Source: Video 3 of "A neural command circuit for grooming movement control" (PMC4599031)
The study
The authors use genetics, behaviour, anatomy and calcium imaging in adult flies to ask how sensory neurons of the antennae and neurons further inside the nervous system control stereotyped movements.

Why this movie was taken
It shows the antennal displacement assay in a control fly. Iron powder was glued to the third antennal segments, and the fly was left to recover for 12 h. It was then tethered by a pin glued to the thorax and placed on a 6 mm air-supported ball inside an electromagnet, which is used to move the antennae. An infrared light behind the fly shows when the magnetic field is applied. In the assay the field is pulsed at 1 Hz (0.5 s on, 0.5 s off) for 10 s, four times, with 30 s rests; how much of this the movie covers is not stated. The control genotype given for the assay is w1118; UAS-TNT; pBPGAL4U (males, 5-8 days old). Single view from the front; no fluorescent marker. Frame interval and scale are not given.

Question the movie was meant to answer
What does the fly do, and with which body parts, when the field is on and when it is off?

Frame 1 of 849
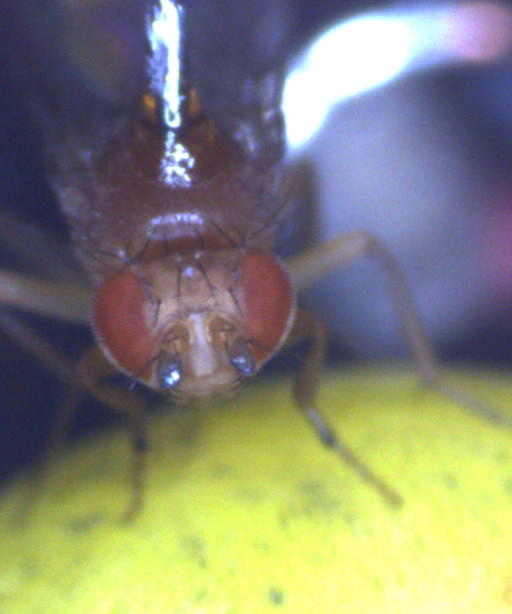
The fly's antennae work as mechanosensors. The third segment pivots on the second, which houses Johnston's organ, a chordotonal organ whose stretch-sensitive neurons report that rotation to the brain. Other work shows that these neurons serve hearing and wind and gravity sensing, and that disturbing the antennae can evoke grooming, in which the forelegs sweep over them. Such a response needs the signal to pass from brain circuits through descending neurons to the foreleg motor circuits of the ventral nerve cord. Here iron powder lets the magnet pull the third segments without touching the fly, testing whether displacement alone releases a movement, and whether it is grooming, walking or something else. The control's GAL4 lacks an enhancer, so tetanus toxin should be essentially unexpressed and synaptic transmission intact.

At present the fly is standing, not grooming. Both forelegs reach down to the ball, well clear of the head, and the visible middle leg is braced out to the side. The dark patches on the forelegs are probably the male's sex combs. Both third segments hang below the face, dark and glinting with iron. A single frame cannot show whether they are deflected, or whether the pale glow behind the fly means the field is on, so I take this posture as a provisional baseline.

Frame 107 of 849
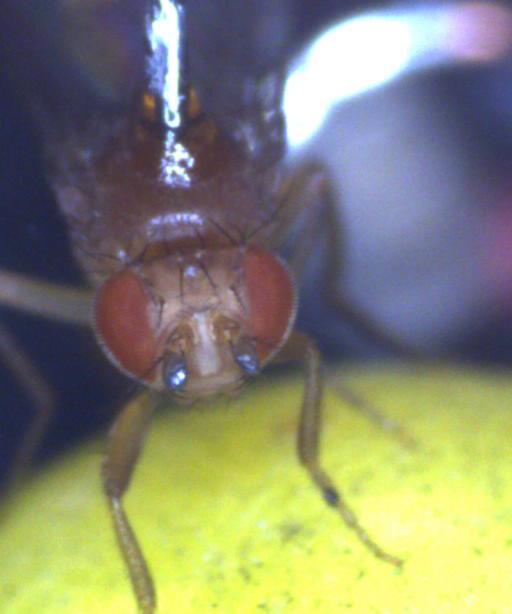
The fly walks and then stops, turning the ball under its tethered body. Its legs take up one stance after another, with the forelegs swinging one at a time while the ball's surface marks shift, and one foreleg is blurred by a fast movement midway. Legs and ball then hold still for about the last 30 frames. The opening posture was therefore a moment within a walking bout rather than a resting baseline.

Walking like this is probably produced by leg motor circuits in the ventral nerve cord, started and stopped by descending signals from the brain, with load and joint sensors in the legs adjusting each step. Too few legs are visible to establish the gait.

Neither foreleg reaches the antennae. The third segments keep the same spacing once the fly stands still, and the light behind the fly never comes on. I therefore read this as spontaneous walking before stimulation, and the closing stillness as the better baseline.

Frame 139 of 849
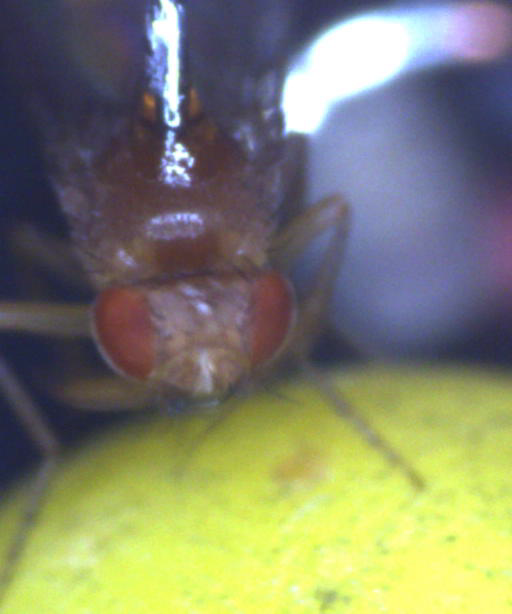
The first field pulse moves the fly from standing to what is probably the start of antennal grooming. It stays still until the infrared light comes on. The third segments then swing toward each other, their spacing falling by about 15% before the head moves, which is probably the displacement that Johnston's organ detects. About four frames after onset, roughly 0.1 s if the pulse lasts the stated 0.5 s, the right foreleg leaves its foothold, and the ball and the left middle leg shift into a new stance. The head rolls left side up while the left foreleg stays on the ball, and before the light goes off that foreleg lifts too. Just after the light goes off, the head is pitched down and both forelegs are drawn up beneath it, hiding the third segments.

The short delay after a visible deflection fits Johnston's organ neurons driving brain circuits that recruit neck and foreleg motor programs together, with the other legs bearing the load. Lowering the head probably brings the antennae within reach. A sweep along them is not yet resolved, and one pulse cannot exclude coincidence.

The earlier pale glow now proves to be the field-off state, confirming a pre-stimulus baseline at the start.

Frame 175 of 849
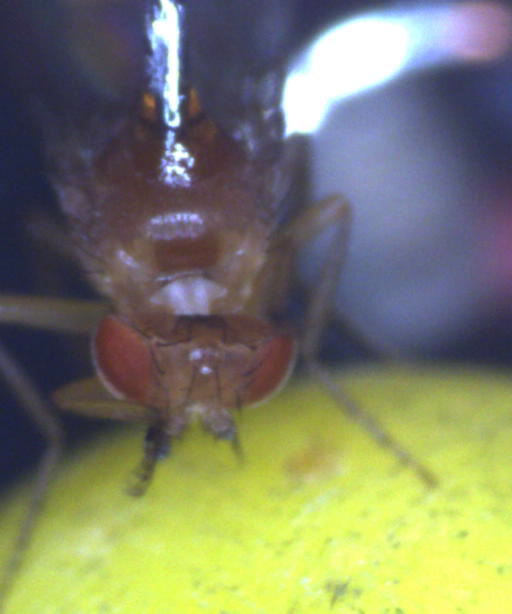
The fly begins its second antennal bout just before the second field pulse, so that pulse did not trigger it. With the field off, it lifts its head, uncovers both antennae and lowers its forelegs, which cross and part below the face in what is probably a short leg rub. While the light is still off and the third segments have not swung inward, the head rolls left side up and the right foreleg rises. As the field returns, the left foreleg is still low. Both forelegs then come up beneath the head, which pitches down far enough to expose the neck. After the field goes off, a foreleg tarsus lies along the right antenna, probably in a sweep.

This bout starts about 15 frames after the first pulse ended, nearly half a second. Activity left over from that pulse, or an internal grooming rhythm, is therefore more likely than a direct reply to the antennae springing back. Sweeping continues through the new pulse and past its end, so the field may prolong a program that can also sustain itself. The middle legs remain planted and the ball scarcely turns, so the forelegs are free to groom while walking is probably held off.

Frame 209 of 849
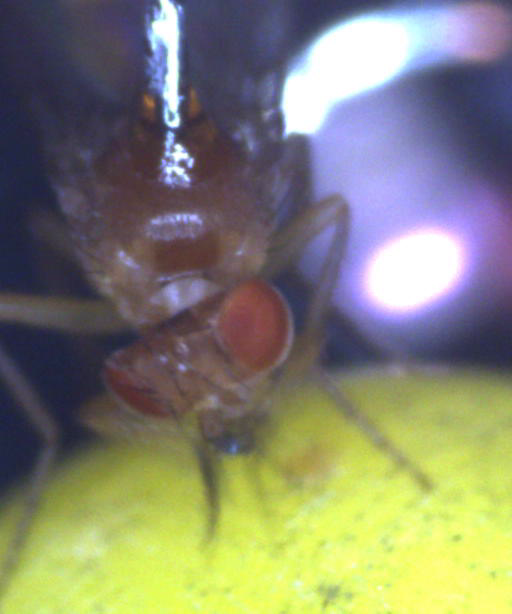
The fly keeps grooming through most of the field-off phase, breaks off just before the third pulse, and starts again within it, so the field seems to renew the behaviour rather than drive each sweep. With the field off, both forelegs work beneath the bowed head, which rolls right side up. The head then levels and the forelegs drop to the ball before the light returns. As the pulse begins, both third segments swing toward each other while the head is still, and the forelegs cross in what is probably a leg-rubbing stroke, which flies use to clean off debris. About five frames after onset, the head rolls steeply the other way and the forelegs return, one tarsus beside an antenna as the light fades.

The reversed roll suggests that neck and foreleg motor circuits are coordinated, probably to present each antenna in turn, though I cannot tell which one is swept. The visible middle legs and the ball hardly move, so walking remains halted. The delay from deflection to sweep resembles that in the first pulse, which supports an antennal trigger, although the bout before the second pulse shows that sweeps can also begin without pull.

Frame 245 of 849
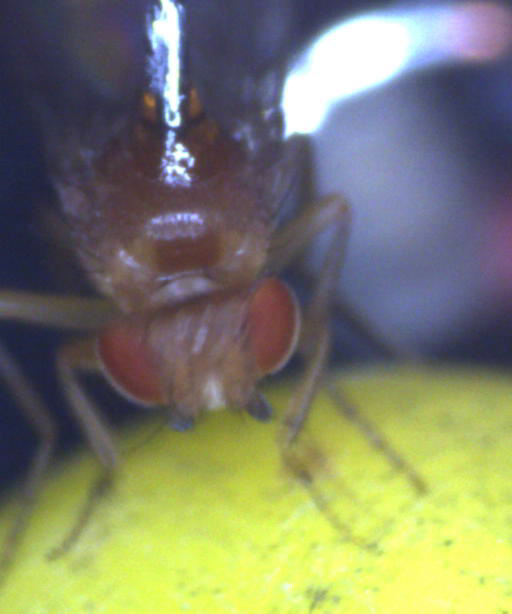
The fly grooms through the field-off phase, plants its forelegs during the fourth pulse, then grooms again before the pulse ends. After the third pulse, the forelegs work beneath the bowed head, which rolls right side up. They are still there as the field returns, one tarsus beside the left antenna. With the field fully on, the head lifts and levels, exposing both antennae, and the forelegs stand apart on the ball. Before the light goes off, the forelegs are back under the head, which has rolled left side up, and one seems to reach the edge of the right eye, so the sweep may extend beyond the antenna.

This break follows field onset within a few frames, whereas the last one began before its pulse; the restart comes about nine frames after onset. Rhythmic antennal input may therefore be adjusting the timing of bouts rather than setting it outright, and an internal grooming rhythm near the pulse rate could look similar.

This time the forelegs are back on the ball soon after the field goes off, while the head remains bowed. Persistence after a pulse therefore varies, and neck and foreleg programs need not end together. The middle legs and ball stay still, with no return to walking.

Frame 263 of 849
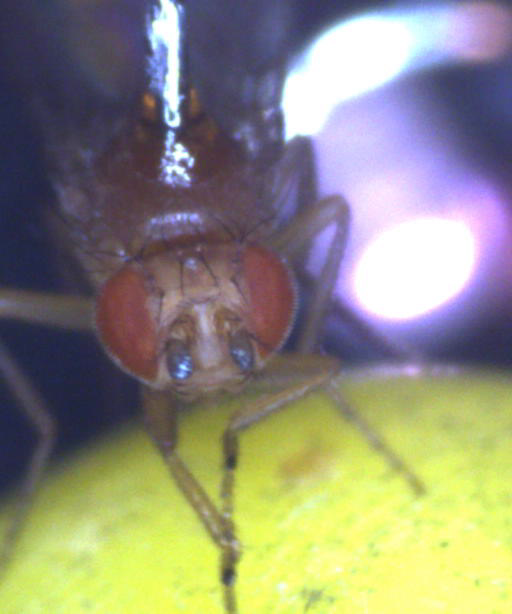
The fly stops antennal grooming and turns to rubbing its forelegs together while the field is off. The head lifts and levels, uncovering both antennae. The forelegs then leave their separate footholds and cross one way and then the other. Before the light returns they settle into a held pose, the left foreleg bent outward at its knee with its tarsus pressed against the right. In other work, such rubbing alternates with head sweeps and clears debris from the legs (PMC4136539); this supports the leg-rubbing reading of the crossed forelegs early in the third pulse. The foreleg circuits are therefore probably moving to the next step in a grooming cycle that needs no current antennal pull.

As the fifth pulse begins, the third segments swing toward each other, their spacing falling by about a fifth while the head stays still, so Johnston's organ is probably stimulated again. The legs were already holding before the light came on, so their stillness is not a reply to this pulse. The middle legs and ball stay still, so walking remains halted.

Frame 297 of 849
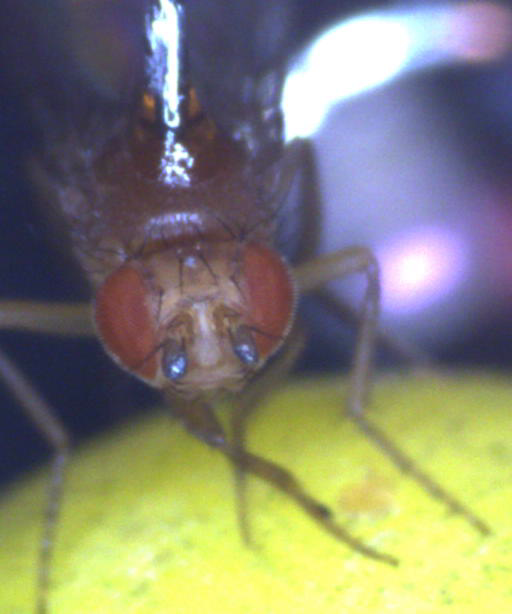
The fly does not answer the fifth pulse with antennal grooming. It keeps the leg-rubbing pose it had taken up before the field came on, and its left foreleg starts to move again shortly before the field goes off. The third segments stay drawn together throughout, so Johnston's organ is probably still signalling, yet neither the start nor the end of the hold falls on a field edge. The stillness is therefore more likely a slow or resting phase of the rubbing cycle than a brake applied by antennal input. Leg cleaning under way may also take priority over a new sweep.

After the field goes off, the forelegs blur, cross, scissor against each other near the sex combs, and cross again. The head stays level, as if neck and sweeping programs are disengaged while leg cleaning runs without current pull. The third segments end farther apart than during the pulse, consistent with release.

As the sixth pulse starts, the ball has turned slightly toward the fly's left, carrying both planted middle legs with it. This is probably a push or postural adjustment, since no stepping is seen.

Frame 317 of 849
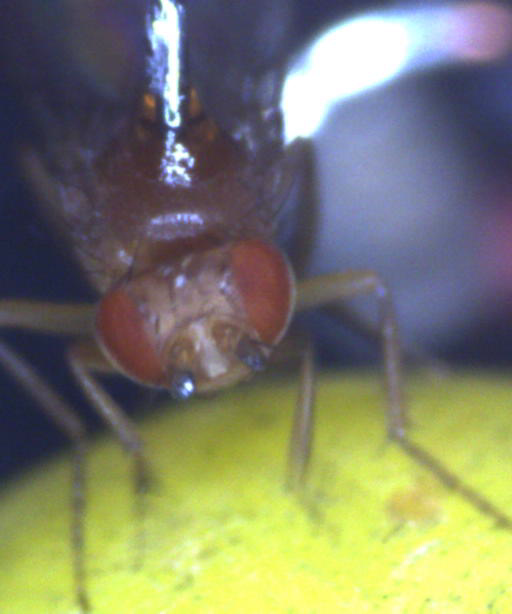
The fly keeps rubbing its forelegs through most of the sixth pulse, so antennal deflection alone neither stops leg cleaning nor forces a sweep. Both third segments swing toward each other and stay there while the light is on, yet the forelegs cross one way, cross the other, come together and slide apart. The head stays level until the end of the pulse. Johnston's organ is probably being stimulated, but the leg-rubbing circuit seems to have priority or to need to finish before sweeping can restart.

As the field goes off, the head is already rolling left side up and the right foreleg is raised beside it, while the left stays low. This looks like the start of a sweep, begun with the field on or just as it ends. It is cut short: just after the light goes off, the head is still rolled and bowed but both forelegs are down and apart, and no tarsus is seen on an antenna. Neck and foreleg motor circuits have therefore re-engaged only briefly.

The ball rocks slightly during rubbing, carrying the planted middle legs with it, probably through reaction forces from the strokes rather than walking.

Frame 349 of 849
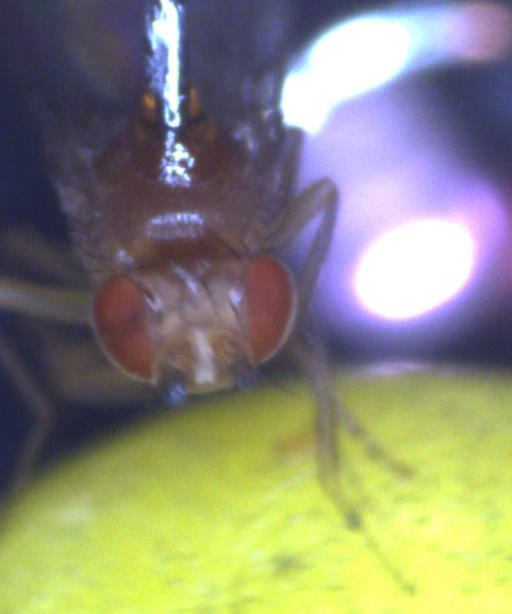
The fly briefly walks during the field-off phase, then stops and begins what looks like a one-legged antennal sweep in the seventh pulse. Out of the rolled, forelegs-down posture, the head stays slightly bowed as the forelegs take new footholds: the left is out of view, probably in swing, while the right bears down, and it is replanted by the time the field returns. The ball's surface passes back beneath the fly, carrying the planted left middle leg with it, as in a forward step.

With the field on, the ball turns much less and the left foreleg stays down. The right foreleg leaves the ball, the head pitches down and exposes the neck, then lifts partly and levels as that leg blurs beneath and beside it. The same leg rose first in the first pulse, and in both cases it left the ball within about five frames of onset from a fly that was not grooming. Renewed Johnston's organ input has probably tipped descending control from walking back to grooming now that rubbing is over, though tarsal contact with an antenna is not resolved.

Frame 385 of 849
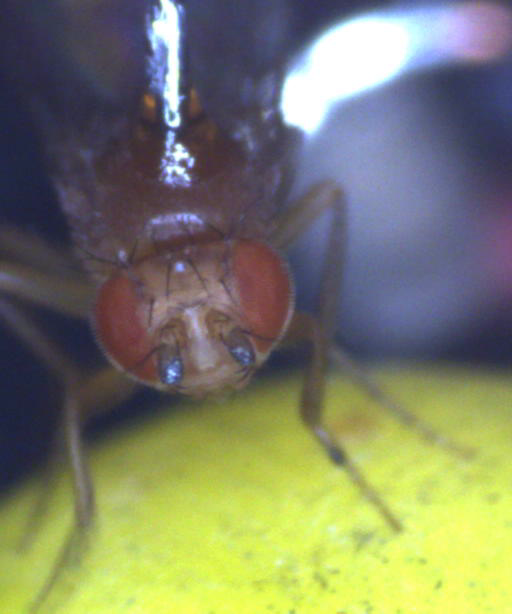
The fly turns what began as a one-legged movement into bilateral antennal grooming that continues through the field-off phase and ends within the eighth pulse. After the seventh pulse goes off, the left foreleg also rises beside the head. The bowed head exposes the neck, and the forelegs blur beneath it as it rolls. As the field returns, the head pitches down steeply while the right foreleg reaches across under the face. The forelegs keep changing position early in the pulse, then both are planted apart while the light is still on, and the head lifts, left side up, uncovering the antennae.

Neck and foreleg programs therefore disengage almost together here, during antennal pull. This supports a bout that sustains itself and then stops, possibly because the grooming circuit adapts, over one tied to each deflection. With the field off, the third segments spread apart while the head holds still, as expected on release, and no new sweep follows yet. The ball drifts only slightly, without clear stepping.

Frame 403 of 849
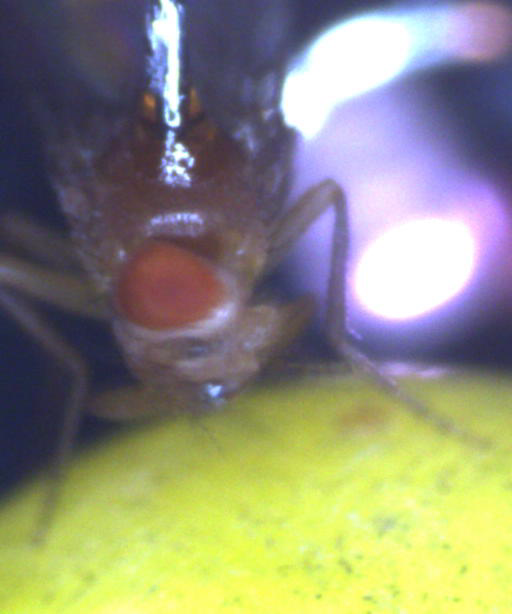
The fly restarts antennal grooming in the field-off phase, from planted forelegs, before the ninth pulse. The pause was therefore short, which weakens my suggestion that the circuit had adapted, unless it recovers very quickly. As before the second pulse, the restart needs no current pull, but it comes sooner, within about ten frames of release. Johnston's organ neurons may have answered the antennae springing back this time, or activity left over from earlier pulses may have set off another bout.

The forelegs lead: they shift inward and lift while the head is still level enough to show both antennae. The head then rolls abruptly, probably left side up, and pitches down as both forelegs fold in against it, with a tarsus briefly projecting past its left side. This posture then changes little, still holding as the ninth pulse begins. Neck motor circuits are probably holding the lower, iron-coated antenna within foreleg reach, although contact is hidden. The middle legs stay planted and the ball barely turns, so the fly grooms without walking.

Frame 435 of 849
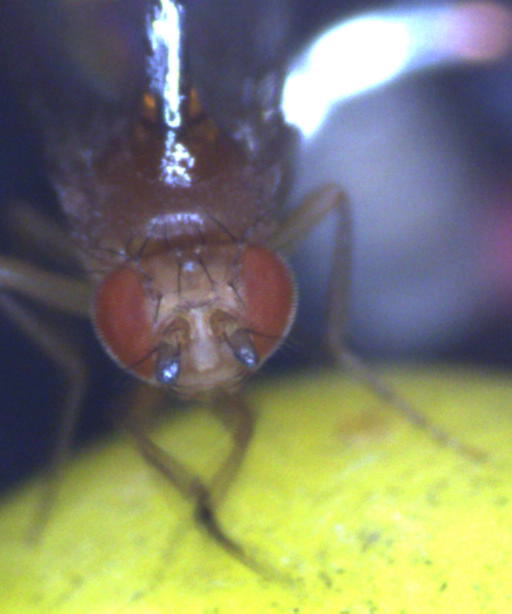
The fly breaks off one antennal bout early in the ninth pulse, starts another before the pulse ends, then turns to leg rubbing once the field is off. With the light still on, the head snaps from its roll to level and both forelegs come down, one blurred. The neck then rolls the left side up again and the forelegs fold beneath the head. One reaches under the face toward the left, close to the exposed left antenna, though contact is not resolved.

A pause just after onset and a restart about nine frames into the pulse were also seen in the fourth pulse. That favours deflection adjusting bout timing, but the break around the third pulse began before the field, and an internal rhythm near the pulse rate could look alike.

After the field goes off, the head levels while the forelegs make a last stroke beneath the antennae; then the legs separate, come together and cross. As after the fourth pulse, sweeping gives way to rubbing, probably an internally ordered step, since the third segments have spread back and no pull remains. The planted middle legs and nearly still ball show that walking stays halted.

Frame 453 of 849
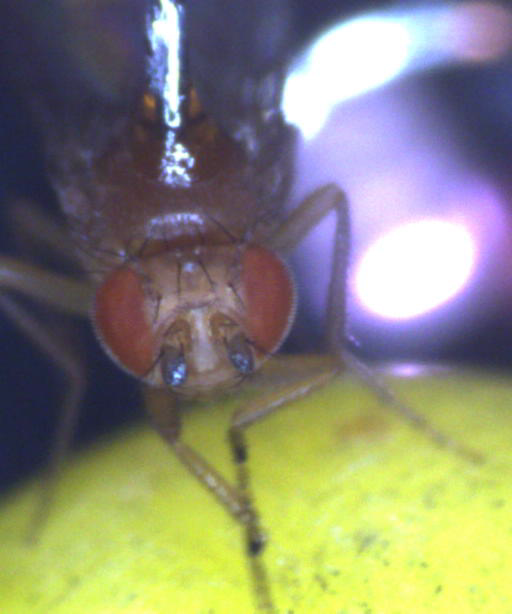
The fly again holds still partway through leg rubbing, in the same pose as around the fifth pulse. As the tenth pulse begins, the crossed forelegs make another stroke. The left foreleg then bends outward at its knee, its tarsus lying against the right foreleg near the sex comb. Movement dies away over about ten frames, leaving both legs almost still with only slight shifts. The head stays level.

Both third segments swing toward each other and remain there, their spacing down by about 15%, so Johnston's organ is probably signalling a sustained deflection. The hold falls inside the pulse this time, but before the fifth pulse the legs had reached this pose with no pull, and in the sixth they kept rubbing. The pose is therefore more likely a regular part of the rubbing cycle than a brake by antennal input, although a contribution here cannot be excluded. The middle legs and ball stay still, and no antennal sweep follows within this part of the pulse.

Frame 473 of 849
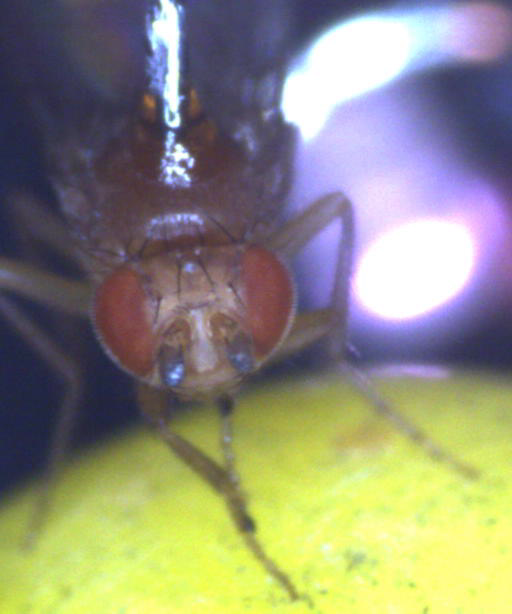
The fly resumes leg rubbing after the tenth field pulse, with no antennal sweep. The hold just outlasts the field: once the light is off, the crossed forelegs stay briefly, then separate, blur past each other, cross, and come together again. Release of the antennae might have freed the strokes here, but around the fifth pulse they restarted before release, so no fixed link to the field appears.

The next stop supports this. With the field off and the third segments still apart, the left foreleg folds outward, its tarsus against the right near the sex comb, several frames before the light returns, and the posture is nearly unchanged as the field comes on. The rubbing circuit is therefore probably pausing at a regular point in its own cycle. The head stays level, so neck and sweeping programs remain disengaged, and the middle legs stay planted as the ball shifts slightly, without stepping.

An eleventh field-on period exceeds the nominal ten pulses per train, so this recording may not follow the stated protocol exactly.

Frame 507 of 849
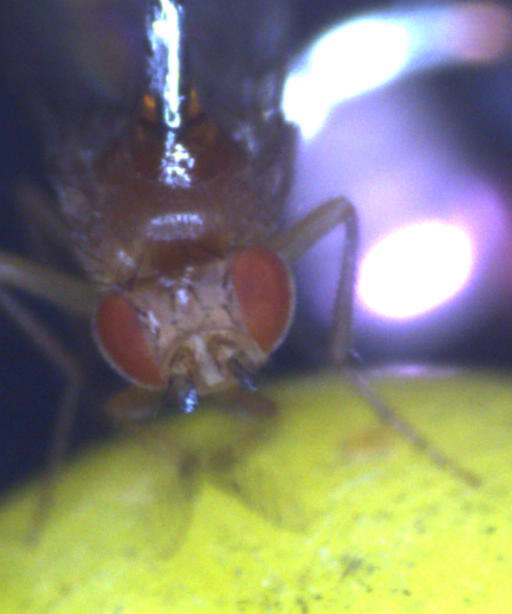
The fly finishes a bout of leg rubbing and goes back to head-directed grooming, with no field edge to trigger the switch. The forelegs leave their paused pose, blur, press together and slide apart while the head stays level. Then both femora are drawn up beneath the face with tarsi alongside the antennae, the head rolls left side up and pitches down, exposing the neck, and the forelegs move fast below the uncovered antennae. This is probably an antennal sweep, perhaps already returning to rubbing; contact is not resolved.

The light stays on throughout, about twice as long as in each of the ten earlier pulses, so this is not a normal pulse; the train may have ended with the field held on. The third segments swing toward each other at its start and then hold, with no new swing before the switch about 25 frames later. Grooming circuits are therefore probably alternating between cleaning the legs and sweeping the head on an internal cycle, as known in flies (PMC8694699), though the sustained antennal deflection could also contribute.

The planted middle legs and still ball show that walking remains held off.

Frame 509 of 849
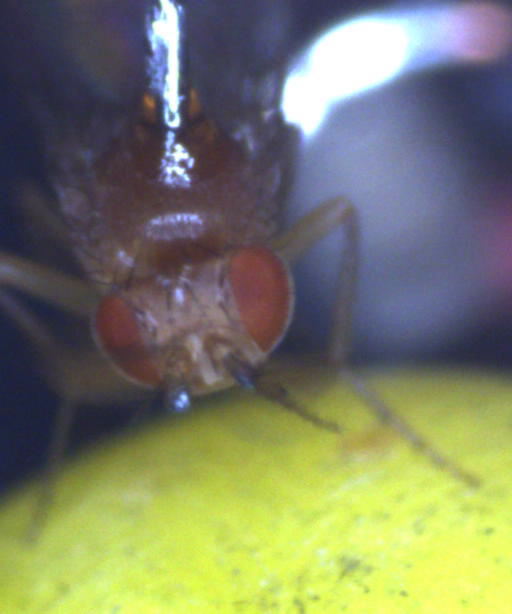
The fly is in the middle of an antennal sweep as the unusually long field-on period ends. This supports the sweep reading of the last view over a return to rubbing. The head stays bowed, left side up, and rolls slightly further. The forelegs, which were moving fast below the face, have now risen. One, probably the right, has its knee out beside the head and seems to reach under the face, and its tarsus emerges sharply alongside the left third segment. Contact is likely but not proven.

The sweep was already under way with the field on, so release of the antennae cannot have started it. With only two frames between these views, a new response to release is also unlikely to explain the leg's new position. Neck and foreleg circuits are probably completing a stroke under their own rhythm. The right third segment shifts slightly outward, consistent with release, though head roll could contribute. The middle legs and ball stay still.

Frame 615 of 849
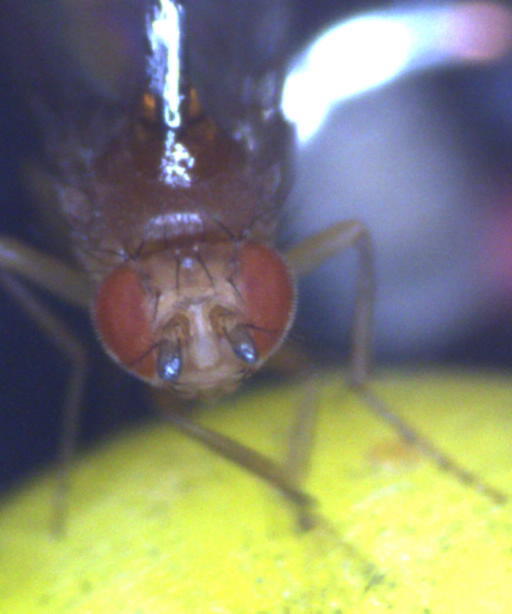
The fly completes its head sweeps and moves on to leg rubbing with no field pulses to prompt it. For about the first 30 frames the head stays bowed and the forelegs repeatedly work beneath the antennae. The head then levels and the forelegs come down apart, before meeting, crossing, scissoring near the sex combs and blurring in another stroke. The field is off throughout, over a stretch that earlier held three pulses, so the train has ended or paused.

Grooming therefore outlasts the stimulus by far more than one off-phase. The third segments hold a steady spacing, so renewed Johnston's organ input is unlikely to be timing these steps. The sweep-to-rub order seen after the fourth and ninth pulses recurs, supporting an internal cycle, perhaps aided by bristle input from debris on the legs. Early in the rub the left foreleg again folds outward with its tarsus on the right and both legs hold still for about 14 frames, as around the fifth and tenth pulses. With no field present, this shows that the rubbing program pauses in this pose by itself.

The middle legs stay planted. Late on, the ball turns slightly toward the fly's left and carries them along, probably pushed by the rubbing; no stepping is seen.

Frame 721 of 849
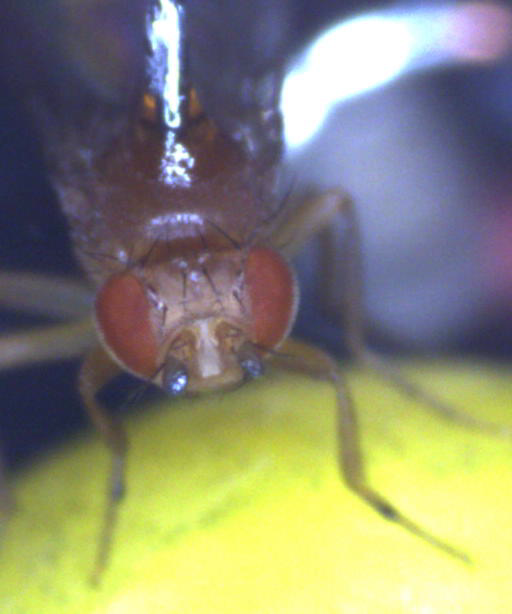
The fly finishes rubbing its forelegs and goes back to walking, its main activity before stimulation. For most of this stretch the leg-cleaning strokes continue: the forelegs line up, separate, cross, slide apart in a blur and cross again with the tarsi overlapping, while the head stays level. The ball turns a little toward the fly's left with the right middle leg's foothold, as in earlier rubbing. Near the end another left leg, probably the hind leg, shifts to a new position while the forelegs are still rubbing.

About 15 frames before the end the crossed forelegs part, the ball spins fast and the head pitches slightly down. The forelegs take separate footholds, then the left swings forward while the right stays planted, and the earlier surface marks are gone. The switch from rubbing to stepping is therefore abrupt, and neither foreleg reaches an antenna.

The field is off and the third segments show no clear swing, so this switch needs no new pull. Probably the grooming drive has run down, releasing the walking circuits it had held off. The only earlier clear walking bout after stimulation began also came at the end of rubbing, after a brief sweep-like movement.

